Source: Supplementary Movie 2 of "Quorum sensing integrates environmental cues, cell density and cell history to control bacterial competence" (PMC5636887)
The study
The authors use batch cultures, single-cell microscopy and a mathematical model to study what controls competence (the transient state in which cells can take up DNA) in Streptococcus pneumoniae. Competence is regulated by a secreted peptide, CSP, made from the comC product.

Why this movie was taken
It is a mixed-strain test on a semi-solid surface. Two strains of encapsulated D39 were spotted together: wild type (ADP249) and a comC-deficient mutant (ADP247) that cannot produce CSP. Both carry the late competence gene ssbB fused to gfp, so green reports competence. Only the mutant constitutively makes a red fluorescent protein (mKate2, cytoplasmic), which serves to identify it. Cells were precultured at pH 6.8, then placed on a polyacrylamide slide with C+Y medium at pH 7.9. Single panel: overlay of phase contrast (grey), GFP (green) and RFP (red). The printed clock runs from 0 to 170 min; 18 frames, so about 10 min apart (inferred). Scale bar 5 µm.

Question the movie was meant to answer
Does the competence reporter come on in either colony, when and in which cells, and how are the two colonies positioned relative to each other at that time?

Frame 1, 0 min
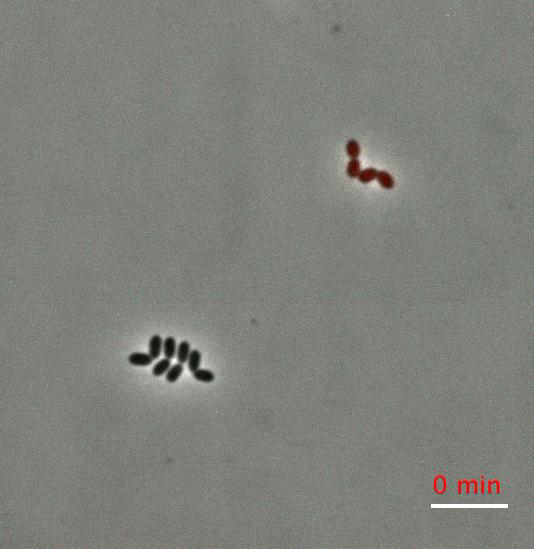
Two founder groups of pneumococci, about 15 µm apart at their nearest cells, are starting out on fresh medium with competence off. The wild type is a folded chain of eight unlabelled cells; the comC mutant is a chain of four, identified by cytoplasmic mKate2. Daughters stay linked end to end after division, so each group should grow into a largely clonal microcolony.

From other work, the ComAB transporter processes and exports the comC product as CSP. CSP binds the membrane kinase ComD, which phosphorylates ComE; ComE then boosts comAB and comCDE, closing a positive feedback loop, and switches on comX. The ComX sigma factor drives late genes such as ssbB, so GFP reports the end of this cascade and lags behind CSP sensing. Acidic preculture holds the loop down, while pH 7.9 permits it.

The mutant makes no CSP but presumably still has ComD and ComE, making it a detector for peptide from its neighbours. If CSP spreads freely, the mutant could respond across the gap; if producers largely retain it, the mutant may need close proximity or contact. Neither strain shows evident ssbB-GFP now, as expected after acidic preculture, and the cell-free gap gives the test a separated starting point.

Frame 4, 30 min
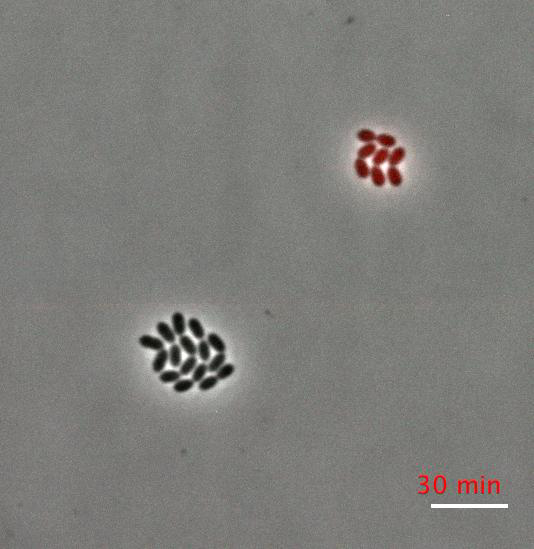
Both strains resumed growth without an obvious lag and completed about one round of division, while competence stayed off. The wild type went from 8 to 16 cells and the mutant from 4 to 8, a doubling time near 30 min for each, so losing comC carries no visible growth cost here. Cells first lengthened, then most pinched at mid-cell by 20 min in near step. In pneumococci, FtsZ-guided wall synthesis at mid-cell drives both elongation and septation. Linked sisters then pivoted and packed side by side, turning chains into compact microcolonies.

Neither strain shows ssbB-GFP above background. Wild-type cells have probably begun exporting CSP at a basal rate, but too little to trigger the ComDE loop, or too recently for GFP to have been made and matured. Doubling the producers should raise local peptide. The mutant, still marked by mKate2, remains separated by about 14 µm, so the detector test is intact.

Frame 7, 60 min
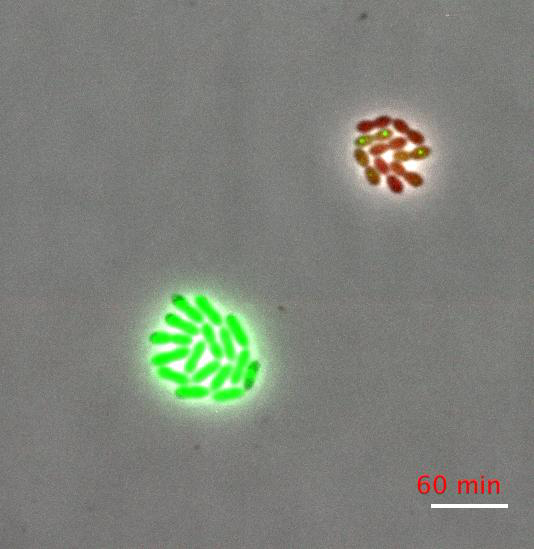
The wild type has fired the competence loop almost as one, and competence has then spread to the comC mutant without contact. SsbB-GFP appeared in essentially all wild-type cells by 40 min, with foci and stronger signal toward the interior, then flooded them by 50–60 min; one edge cell lags. Near-synchrony fits shared CSP rising past the ComD threshold. The foci suggest SsbB gathering on single-stranded DNA, perhaps at replication forks.

The mutant follows about 10 min later. Its cells are still dark at 40 min, brighten from 50 min with the gap at about 13 µm, and by 60 min about 13 of 16 exceed anything seen in this mutant growing alone, in the study's companion movies. Several hold SsbB foci, which scattered light could not make. A strain that cannot make CSP has most simply been switched on by peptide that diffused from the wild type. The same two strains behaved this way when the test was repeated elsewhere (PMC6289044). The response is uneven and much weaker than the wild type's, probably because the mutant receives diluted peptide and cannot add its own.

In the wild type, competence coincides with a division pause: about 16 cells elongate, and only a few begin constricting by 60 min. ComM, known to delay division in competent pneumococci (PMC5696345), is a likely cause. The weakly competent mutant divides on schedule, from 8 to 16 cells.

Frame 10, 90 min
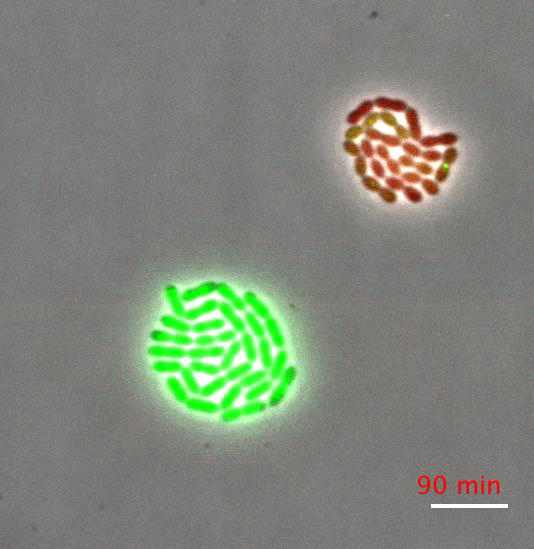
The comC mutant is now a competent colony at low level, while the wild type has resumed dividing. About 29 of 32 mutant cells carry SsbB-GFP above the level of the mutant grown alone. The colony nearly doubles in area, yet its average signal barely falls, so total SsbB-GFP also nearly doubles. Inherited protein would have been halved by growth; the mutant must therefore still be making reporter, presumably because CSP keeps arriving across a gap of 10–12 µm. Signal differs by lineage: one chain is brightest and passes its signal to daughters, while the outer chain on the side away from the wild type stays almost mKate2-only. Bright foci fall from about three to one.

The mutant stays at no more than about a fifth of the wild type's level, and the true difference is larger because the wild type saturates the display. A receiver strain can raise ComD and ComE but cannot add peptide, so it probably lacks the self-reinforcing step that drove the wild type to full signal in about 20 min.

Most wild-type cells constrict by 70 min and resolve into daughters, taking the colony from 16 to over 30 cells. Division was delayed, not blocked, as expected if a transient inhibitor such as ComM decays. SsbB-GFP stays saturated in most of them, so promoter shut-off cannot be read. Some edge cells now have dimmer ends, perhaps as growth dilutes stable protein.

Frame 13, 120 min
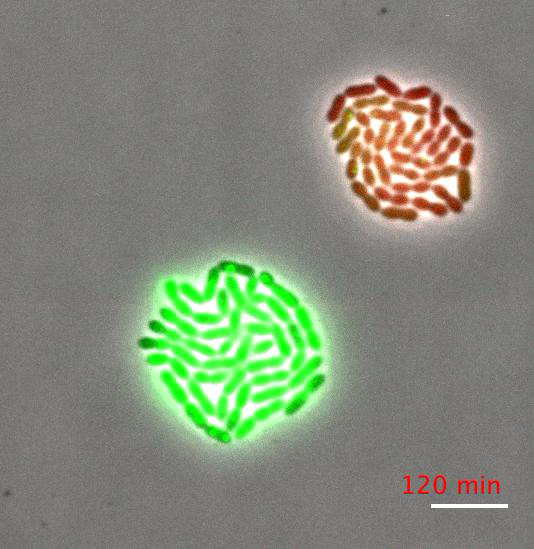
The comC mutant keeps up its low-level competence response, while the wild type is probably leaving competence and growing its reporter out. The mutant again nearly doubles in area, to roughly 55–60 cells, without its SsbB-GFP thinning, so synthesis still balances dilution. The response now leans modestly toward the wild type: the half of the mutant's cells nearer the producers averages about a third more signal than the far half, and the outer chain on the far side remains almost off. That gradient fits diffusing CSP, though the brightest lineage happens to lie on the near side, so ancestry could also produce it. The bright focus of 90 min fades by 100, and small foci appear in other cells by 120. The gap has closed from 10 to about 7.5 µm without a second surge.

The wild type grows by about half, to around 55 cells. A few edge cells lose diffuse SsbB-GFP, mostly after 100 min, and keep compact bright foci. This fits late-gene shut-off, with stable SsbB diluted by growth and the remainder held in clusters. In other work, DprA closes competence by binding phosphorylated ComE (PMC7665891). The interior stays saturated and receives glow from its neighbours, so edge-first dimming need not mean edge-first shut-off.

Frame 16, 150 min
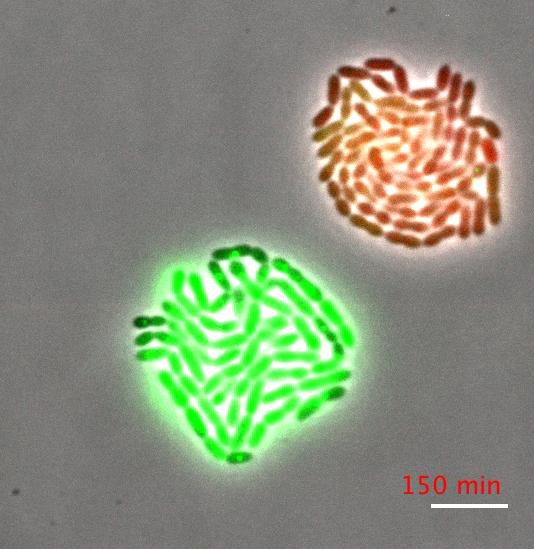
The comC mutant remains weakly competent, and growing to within about 4.6 µm of the wild type does not intensify its response. Its SsbB-GFP holds nearly constant while the colony expands about 1.7-fold, so reporter is still being made. Nearly all cells carry some signal, slightly more in the half nearer the wild type, although glow from neighbours adds to the interior. Foci come and go in single cells: one near an edge is lost by 150 min as another appears elsewhere. The mutant responded when the gap was about 13 µm, and closing it by two thirds brought no new wave, so proximity was not what limited it. Probably the producers' peak export has passed, or the mutant's own shut-off caps the response.

Wild-type SsbB-GFP keeps thinning in some lineages. Terminal cells darken around compact foci, and a short chain just inside the edge dims too, which weakens a purely edge-based effect. In one dim chain a single cell keeps the bright focus, suggesting that SsbB clusters are inherited unequally while diffuse protein is diluted.

The mutant, founded with half as many cells, now nearly matches the wild type in area and has expanded faster over this interval, 1.7-fold against 1.3-fold, consistent with a growth cost of full competence that its own weak response largely escapes.

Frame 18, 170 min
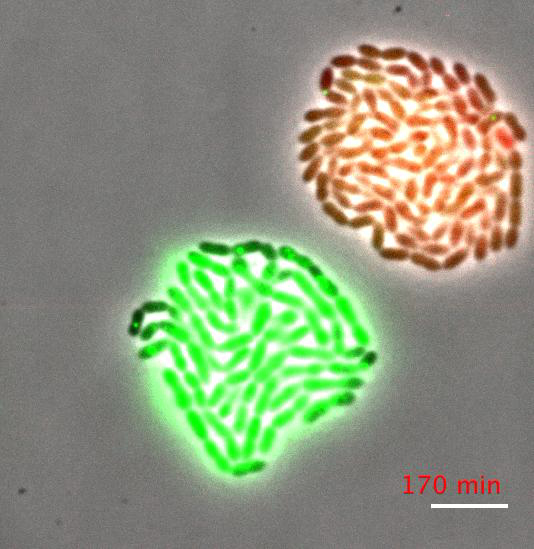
The comC mutant ends the movie still weakly competent and still separate, with about 3 µm between the colonies. SsbB-GFP persists through the colony, modestly stronger on the wild type's side, and holds its level as the colony grows another 1.4-fold. From 60 min onward the signal at the mutant's margin has stayed steady while the colony grew about eightfold, so most of the reporter now present was made after the first response, not inherited from it. Cells also differ less than at first: the brightest lineages have thinned and the faintest have gained a little, though neighbouring glow contributes. Foci remain transient: the one of 150 min is gone, another appears briefly on a side edge, and two others stand out by 170 min.

Competence has thus passed from producers to a non-producer with no contact at any time, as expected if CSP is shared by diffusion. The persistent difference in strength suggests that retention by producers, or the mutant's lack of its own peptide, still limits the receiver.

The wild type continues to dilute its reporter: more terminal cells darken, some keeping a compact focus. Its colony expands only about 1.2-fold, while the mutant keeps dividing and fills in its outer notch.

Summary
Pneumococci become competent when exported CSP activates ComD and ComE. ComE boosts CSP production and switches on ComX, which drives late genes such as ssbB. Both strains start with the reporter off after acidic preculture and double by 30 min at pH 7.9. The wild type then switches on ssbB-GFP almost together, from 40 min to near-saturation by 60 min, as expected from a positive feedback loop. About 10 min after the wild type's onset, at 50 min, the comC mutant begins to respond, and by 60 min most of its cells carry SsbB-GFP, some with foci. Its signal is uneven and at most about a fifth as strong, but it is sustained: it holds steady to 170 min while the colony grows about eightfold, which requires continued synthesis. Wild-type division pauses at about 16 cells, then resumes from about 70 min; the mutant shows no such pause and almost catches up in area by 150 min. From about 100 min, some wild-type lineages dilute diffuse SsbB-GFP while keeping compact foci, probably after late-gene shut-off. The interior stays saturated, so shut-off cannot be timed there.

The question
The reporter comes on in both colonies: first in the wild type by 40 min, then in the CSP-deficient mutant from 50 min, when the colonies are about 13 µm apart (12 µm at 60 min). They never touch; growth narrows the gap to about 3 µm by 170 min. Competence therefore spreads without cell-cell contact. The same mutant grown alone stays dark for 170 min in two companion movies, so its response depends on the wild type, most simply through diffusing CSP. An unencapsulated pair in another companion movie shows the same order, and the test was repeated with these strains elsewhere (PMC6289044). The onset shows no clear preference for the facing side; a modest one appears later. Partial CSP retention is not excluded: work in liquid culture found CSP largely held on cells and passed by contact (PMC4927155). CSP itself is not imaged, and this is one colony pair.

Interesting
1. Wild-type cells elongate without dividing during competence onset, while the weakly competent mutant divides on time. ComM, known to delay division (PMC5696345), may scale with the strength of competence. I am fairly sure of the pause, less of its cause. Test: track FtsZ in a comM deletion and in the mutant given graded CSP.

2. Dimming wild-type lineages keep SsbB foci, sometimes in one cell of a chain. Persistent clusters, perhaps on single-stranded DNA or simply aggregates, may be inherited unequally. I am confident of the foci, unsure of their nature. Test: image a replisome marker with SsbB, and use a fast-degrading ssbB promoter reporter to time shut-off.

3. The mutant's response is weak, patchy by lineage and long-lasting. It may be limited by diluted CSP and by the lack of its own peptide, with lineages differing in ComD or ComE level. Confidence is high that the response is real, moderate about its limits. Test: give the mutant graded synthetic CSP, vary its distance from producers, and remove the wild type after onset to see whether reporter synthesis stops.

